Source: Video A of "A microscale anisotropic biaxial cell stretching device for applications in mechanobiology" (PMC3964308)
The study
The authors build a multi-layered, transparent PDMS microdevice with a suspended membrane that can be stretched independently along two orthogonal directions, and image live human foreskin fibroblasts (HFF) attached to it.

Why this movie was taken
It is cited with the description of how the device works. Phase-contrast view from the top, no fluorescent marker. Cells adhere to a fibronectin-coated, 10 µm thick membrane in the central stretching chamber (800 × 800 µm by design). Of four surrounding low pressure chambers, two are partly visible, left and right; lowering their pressure is meant to pull on the chamber walls and the attached membrane. The frames suggest that the left and right pair is used (horizontal axis). Single panel; black side bars are not part of the image. Strain, stretching frequency, frame interval and playback speed are not stated for this file; no clock or scale bar is seen.

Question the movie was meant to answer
What happens to the chamber walls, the membrane and the attached cells when the low pressure chambers are actuated?

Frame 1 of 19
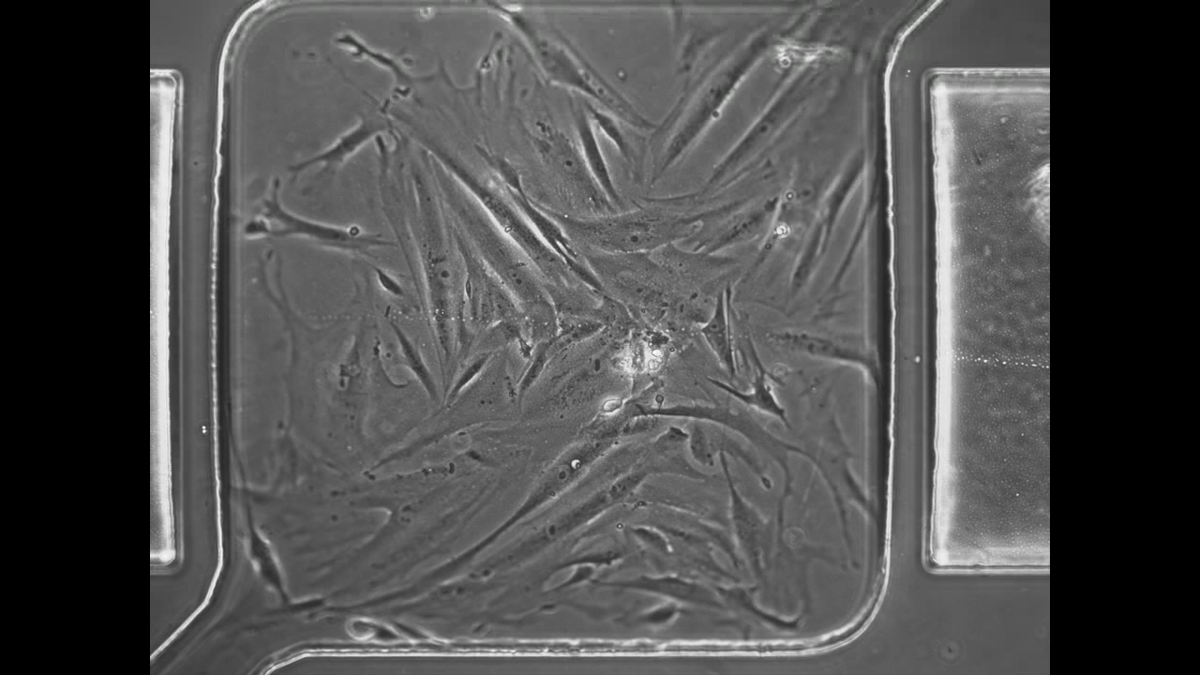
Human foreskin fibroblasts are spread on a thin, fibronectin-coated elastic membrane and are about to be pulled through their own attachments. In fibroblasts generally, integrins grip fibronectin and couple through focal adhesions to contractile actin stress fibres, so the cells both pull on their substrate and feel it deform. If the side chambers lose pressure, the thin walls facing them should bow outward and carry the membrane along, lengthening it from wall to wall. The test is whether the attached cells follow that strain or slip and detach.

The system now looks at rest, or close to it: both side walls run nearly straight between the culture and the pressure chambers, though one frame cannot exclude a small pre-strain. Most fibroblasts are well attached, as their flat, elongated bodies and long tapering processes show, and they overlap in a dense central patch while the margins are sparser. Their long axes point in several directions, many of them diagonal, so the population shows no single alignment to the expected stretch axis, and differently oriented cells should be strained differently along their length. One cell beside the right wall extends a process to its edge, probably anchoring there. The phase-bright cluster near the centre is probably rounded, weakly attached or dying cells. Phase contrast cannot reveal adhesions or stress fibres directly.

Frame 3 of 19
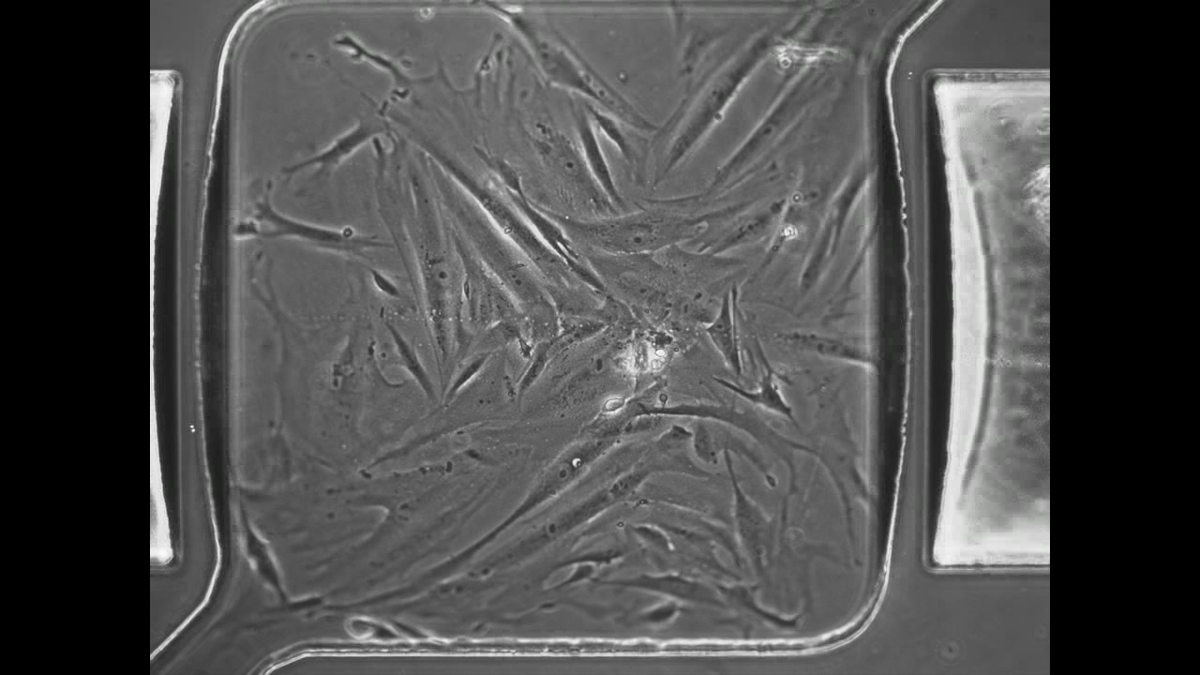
The membrane is now being stretched from wall to wall, and the fibroblasts are carried with it. Both side walls bow outward toward their pressure chambers, most at mid-height and least near the corners, so these chambers have probably lost pressure and are pulling both walls.

The attached cells move apart in step with their position: those near the left wall shift left, those near the right wall shift right by a similar amount, and those near the centre barely move. That graded pattern fits a stretched sheet rather than crawling. Cell landmarks separate by roughly 3% along this axis, with at most slight narrowing across it.

No cell visibly detaches or retracts, so their adhesions are probably holding, with the load presumably passing through integrins into stress fibres. Nor is there a clear active response. The dark band along the right wall now covers the tip of the process there, so its anchorage cannot be judged.

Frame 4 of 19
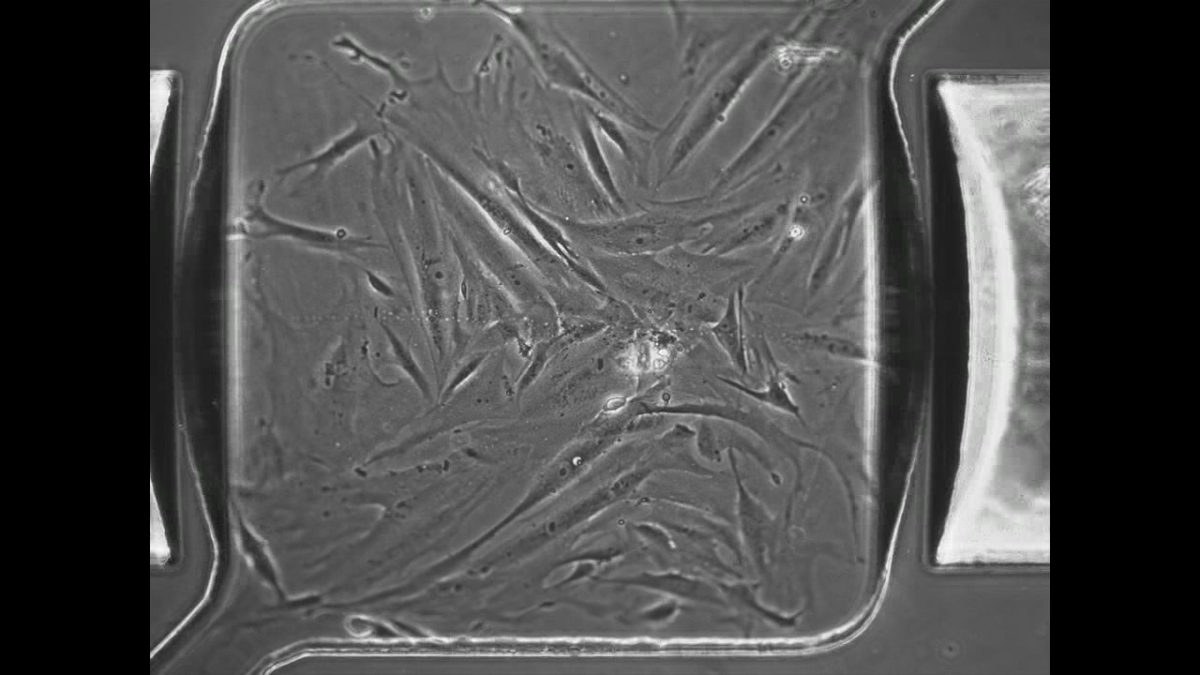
The side chambers pull harder, and the membrane stretches further with the fibroblasts still riding on it. Both walls bow deeper toward their pressure chambers, probably because the pressure there has fallen further. Cell landmarks on opposite sides at mid-height separate by about another 3%, bringing the stretch to roughly 6% since rest. The bright central cluster, which lies a little to the right of the still point of the membrane, moves only about a third as far as cells near the right wall. The membrane also narrows across the stretch axis, by about 2.4% so far at mid-height and less over its full height, as expected if it thins and draws in while the other two walls partly hold it.

The strain is not uniform: cells near the corners shift much less than those at mid-height, matching where the walls bow most. A cell's load therefore depends on its position as well as its orientation.

The process at the right wall moves outward with it and remains continuous up to the dark band, so it has not visibly pulled free, although its tip stays hidden. No other cell visibly rounds up or retracts, so adhesions are probably still holding, and the displacement looks passive.

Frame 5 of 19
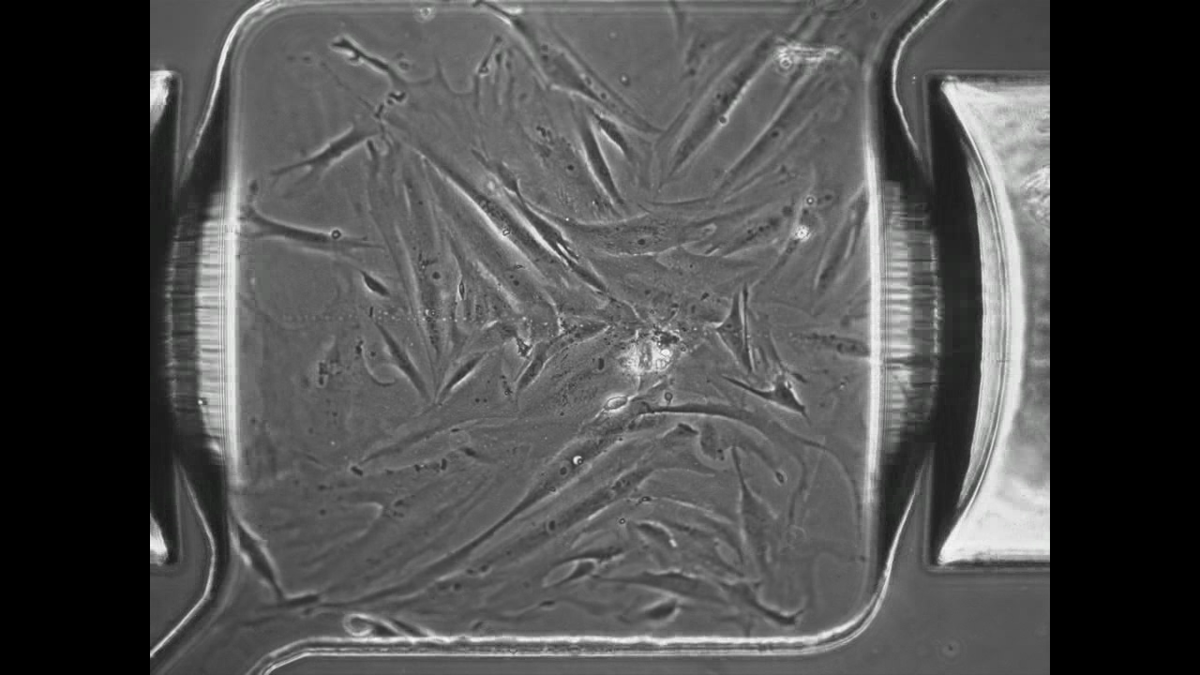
The side chambers pull harder still, and the membrane stretches by a further 2–3% at mid-height, taking the total to roughly 9%. Fibroblasts on opposite flanks again move apart by similar amounts, the central cluster follows by about a third of the right flank's shift, and cells near the corners move less than the flanks, so the membrane is still carrying its cells unevenly but in proportion to where they sit. Narrowing across the axis has grown to about 3% at mid-height, so cells lying across the stretch are being slightly shortened while those lying along it are lengthened.

Both walls bow deeper, and a finely striped zone appears at mid-height within each dark band. The walls are probably tilting or twisting as they bend, refracting light through surface texture; the stripes are unlikely to be stress fibres or cells.

Fibroblasts beside the walls move outward relative to the visible edge, which hardly shifts, so that edge is a poor measure of membrane strain. At the right wall the outer part of the process is now lost beneath that edge while its cell body remains in view beside it, which need not mean retraction. Elsewhere, cells keep their spread shapes, so no detachment or active response is evident.

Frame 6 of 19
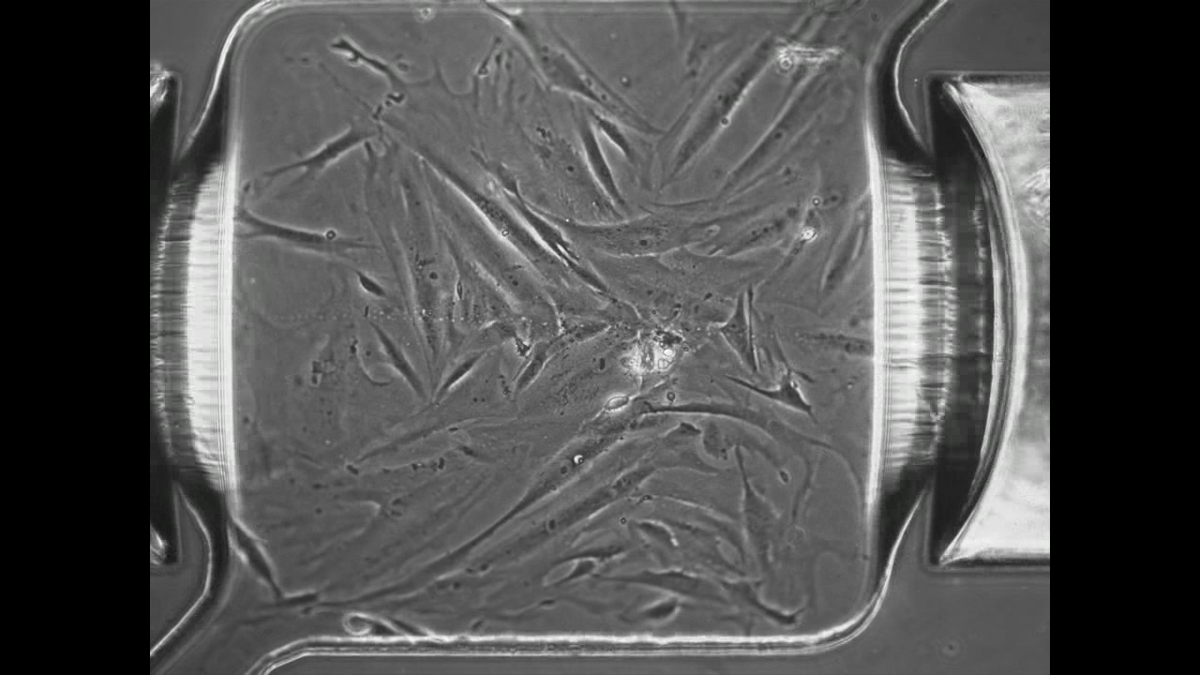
The side chambers are still pulling, and the membrane lengthens by roughly another 2–3% at mid-height, bringing the strain since rest to about 11%. Fibroblasts on the two flanks separate again by similar amounts, and shifts become smaller toward mid-chamber and toward the corners. Narrowing across the stretch axis has reached about 4% at mid-height, roughly a third of the lengthening, so the cells experience one main axis of stretch together with a real transverse compression.

The walls yield further: the visible right wall bows deeper, and the striped zones on both sides widen, probably as more of each tilted wall face refracts light toward the lens.

The long diagonal fibroblasts near the centre show how this reaches single cells. The membrane beneath them lengthens along their diagonal by less than 1% in this step, because narrowing offsets part of the stretch, and it turns them by about half a degree toward the stretch axis. A cell's orientation therefore sets its load. Adhesions along them are probably holding. No cell visibly rounds up or retracts, and no reorientation beyond this passive tilt is evident.

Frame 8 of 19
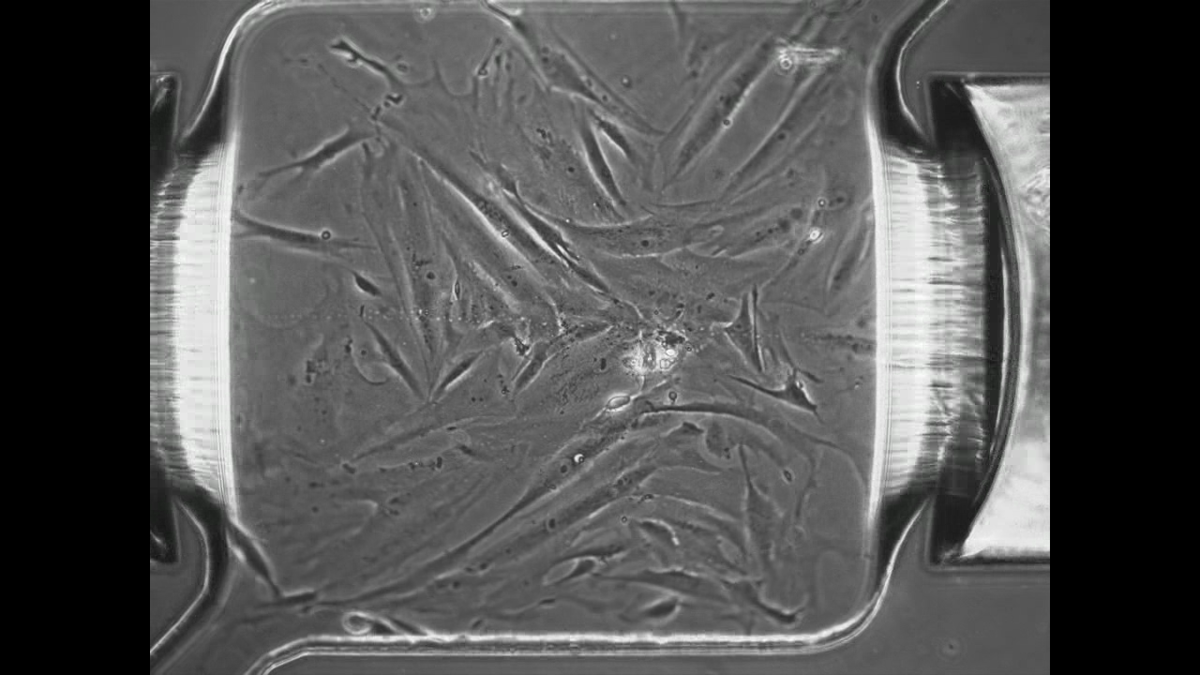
The side chambers keep drawing the walls outward, and the membrane carries its fibroblasts further apart. Cells on opposite flanks separate by a little over 2%, bringing the strain at mid-height to about 14%. The skipped frame merely repeats the previous image, so this is a single stretch step, almost as large as the one before, and gives no sign that the pull is stalling.

The central cluster again moves much less than the flanks, and cells near the corners move less than those at mid-height. Transverse narrowing creeps up to between 4 and 5% at mid-height. The right wall bows deeper, and its striped zone widens as more of the tilted face probably transmits light.

Near the right wall, the branched fibroblasts and the small phase-bright body above them move outward together and keep their outlines. That coherence fits passive transport through intact adhesions. No cell visibly detaches, retracts or actively reorients, although small slippage at individual adhesions would escape phase contrast.

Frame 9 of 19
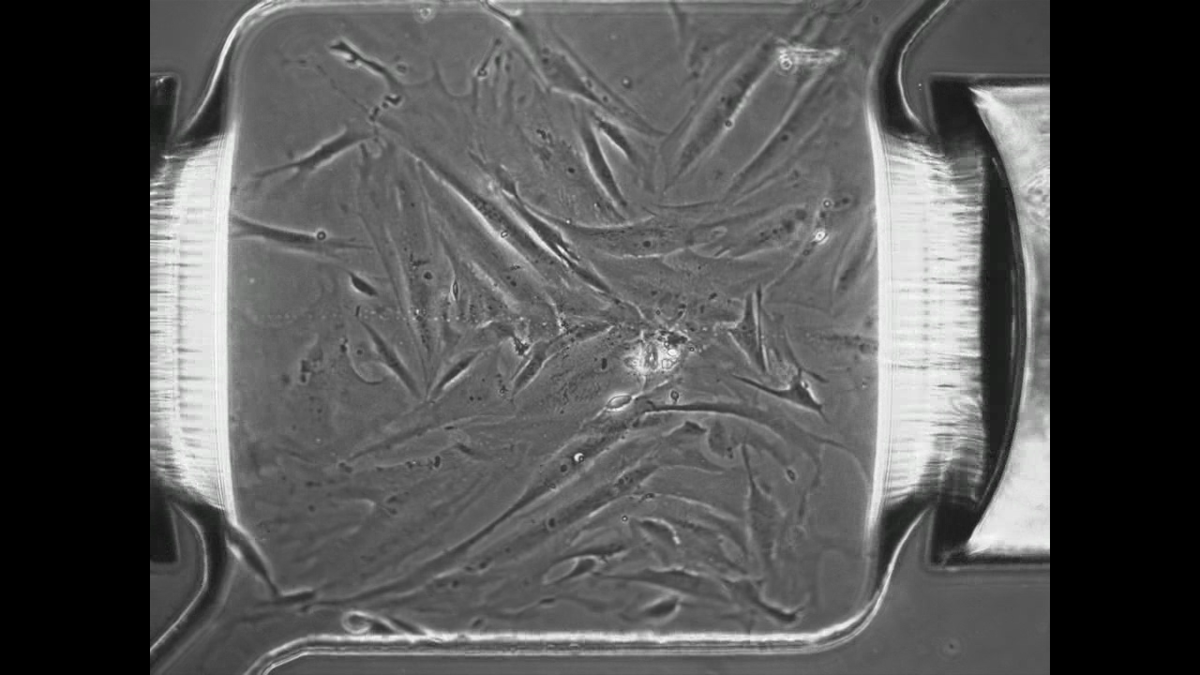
The side chambers are still pulling, and the membrane lengthens by about another 2% at mid-height, bringing the strain to roughly 16%. This step is only a little smaller than the one before, so the walls and membrane are still yielding, perhaps slightly less readily as they tighten. Fibroblasts on the two flanks again move apart by similar amounts, the central cluster drifts by about a quarter to a third of the right flank's shift, and cells near the corners follow with smaller steps. Narrowing across the axis reaches about 5% at mid-height.

The right wall bows a little deeper, and the bright striped zones widen and fill in on both sides, probably because the wall faces tilt further and pass more light. Beside the left wall, the forked end of a fibroblast slides out of view beneath the bright edge while its body and long process remain visible, so its outer anchorage can no longer be judged.

The branched fibroblasts near the right wall keep their processes and spread outlines as they travel outward with nearby cells. No cell visibly rounds up or peels off, so adhesions are probably still transmitting the strain, and active reorientation remains undetected.

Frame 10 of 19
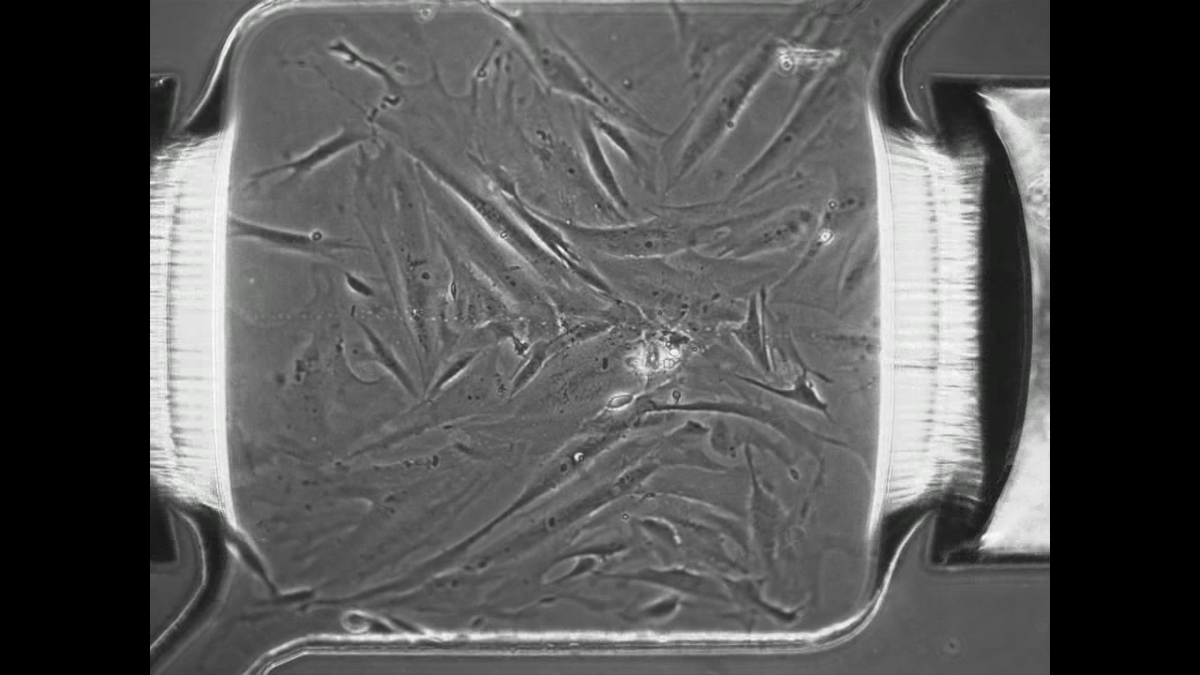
The chambers still pull the walls apart, and the membrane lengthens by about another 2% at mid-height, bringing the strain to roughly 18%. That matches the previous step, so the stretch shows no sign of levelling off, and the right wall again bows deeper. Locally the load differs widely: about 20% just below mid-height but only 8% near the lower margin, so sister cells in one chamber bear very different strains.

The fibroblasts remain tied to this deformation in a graded way. The phase-bright bodies beside cells on the two flanks move apart by similar amounts, while the central cluster and the corner cells move less. Near the right wall the gradient shows over a short distance: the fibroblast closest to the wall travels farther than the branched cells inward of it, as expected if each rides its own patch of membrane.

The membrane has narrowed by nearly 6% at mid-height, and the diagonal fibroblasts near the centre have turned about 5° toward the stretch axis since rest, as the deforming membrane alone would turn them. Visible cells keep their spread outlines and long processes. Adhesions therefore probably still hold, with the load presumably shared by a cytoskeleton that stretches passively. No rounding, peeling or retraction is visible.

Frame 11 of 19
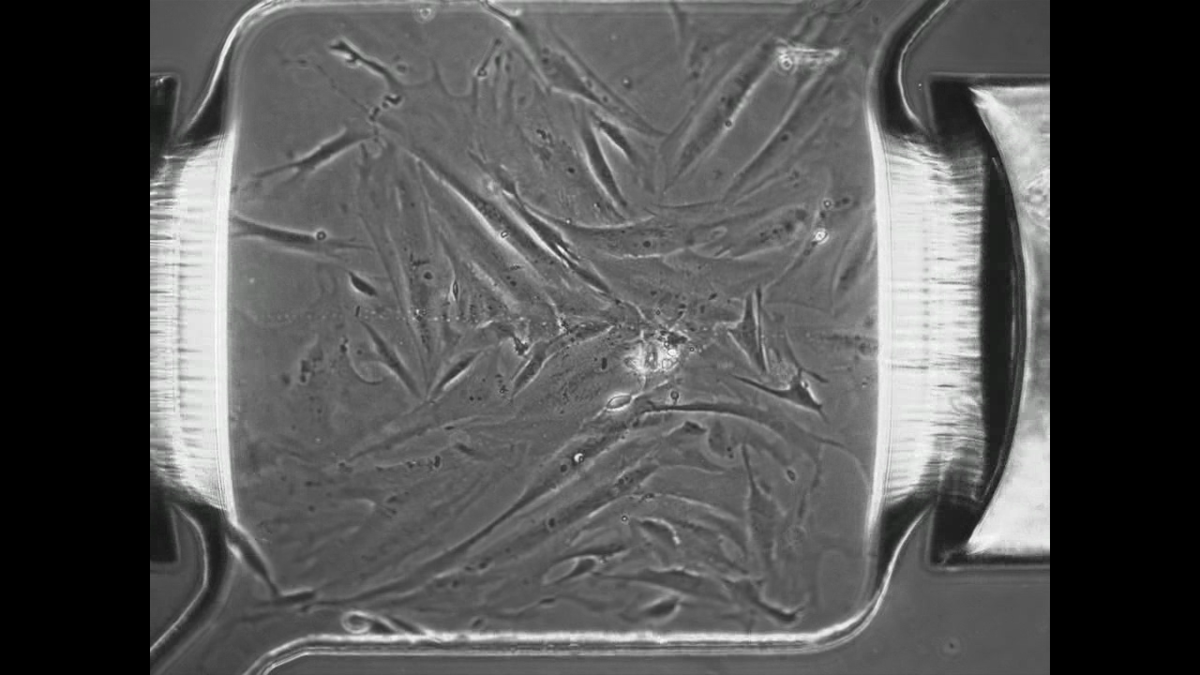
The membrane is now shorter again and its fibroblasts are back inward, so the greatest stretch shown fell at frame 10. The right wall's outer face bows less deeply. If this is real unloading, pressure in the side chambers is being restored and the bent PDMS is springing back.

The phase-bright bodies beside cells on the two flanks approach each other by about 2% of their separation, leaving a strain of roughly 16% at mid-height. The return is graded like loading: the central cluster and corner cells move less than the flanks, and cells near the right wall travel back farther than those inward of them.

Cells and wall texture now match frame 9 almost exactly. That would fit elastic recoil with cells held by firm adhesions, without contraction by the cells. It would also fit the same loading image simply being shown again, so this match alone cannot prove that adhesions held without slip. No outline shows rounding, curling or buckling.

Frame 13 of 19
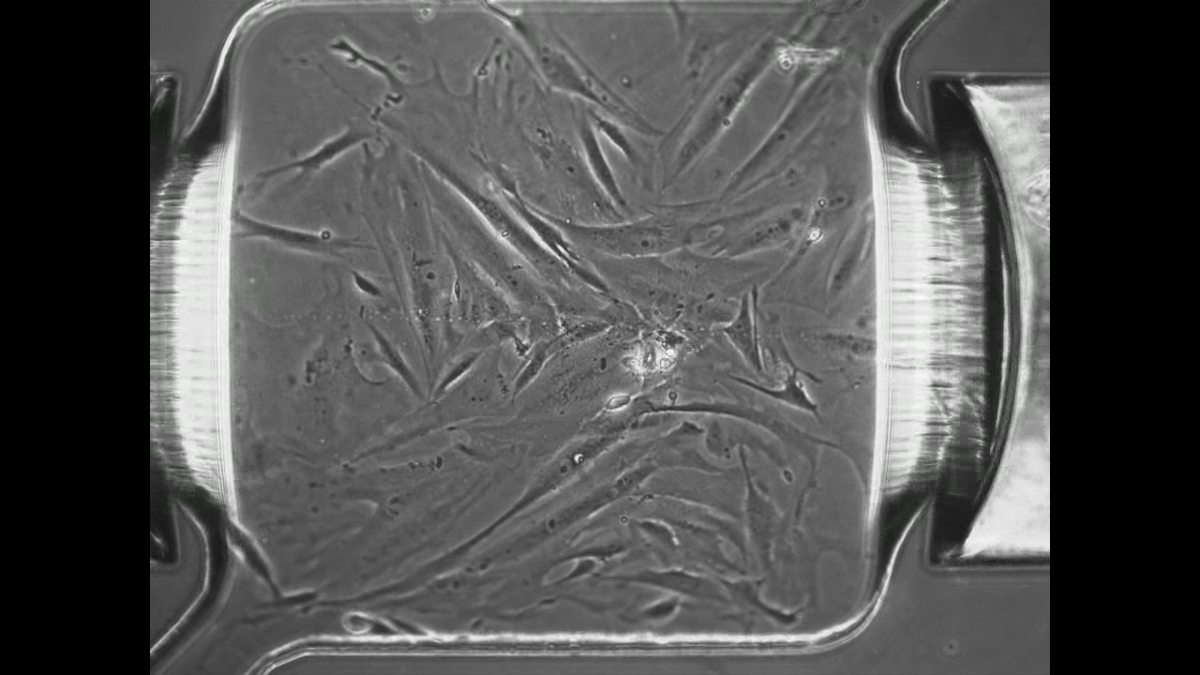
The membrane is shown shortening further as the side walls straighten, and the fibroblasts move back inward with it. The phase-bright bodies beside cells on the two flanks approach each other by just under 2% of their separation, leaving roughly 14% strain at mid-height. This equals the previous step, since the skipped frame only repeats frame 11, so the return is even and not slowing.

The right wall's outer face flattens, and the bright striped zones narrow and break up on both sides, as expected if the stripes come from the bent wall faces.

Every visible cell now lies where it did at frame 8, and frame 11 matched frame 9 in the same way. Each return step therefore reproduces a loading step, with no measurable lag or hysteresis. Either membrane and cells recover almost perfectly elastically under the same pressure steps, or, more likely, the loading images are being played backwards. On the second reading, this interval adds no new evidence that adhesions survive unloading. All cells keep their processes, without visible curling, buckling or detachment, and no active contraction or reorientation is evident.

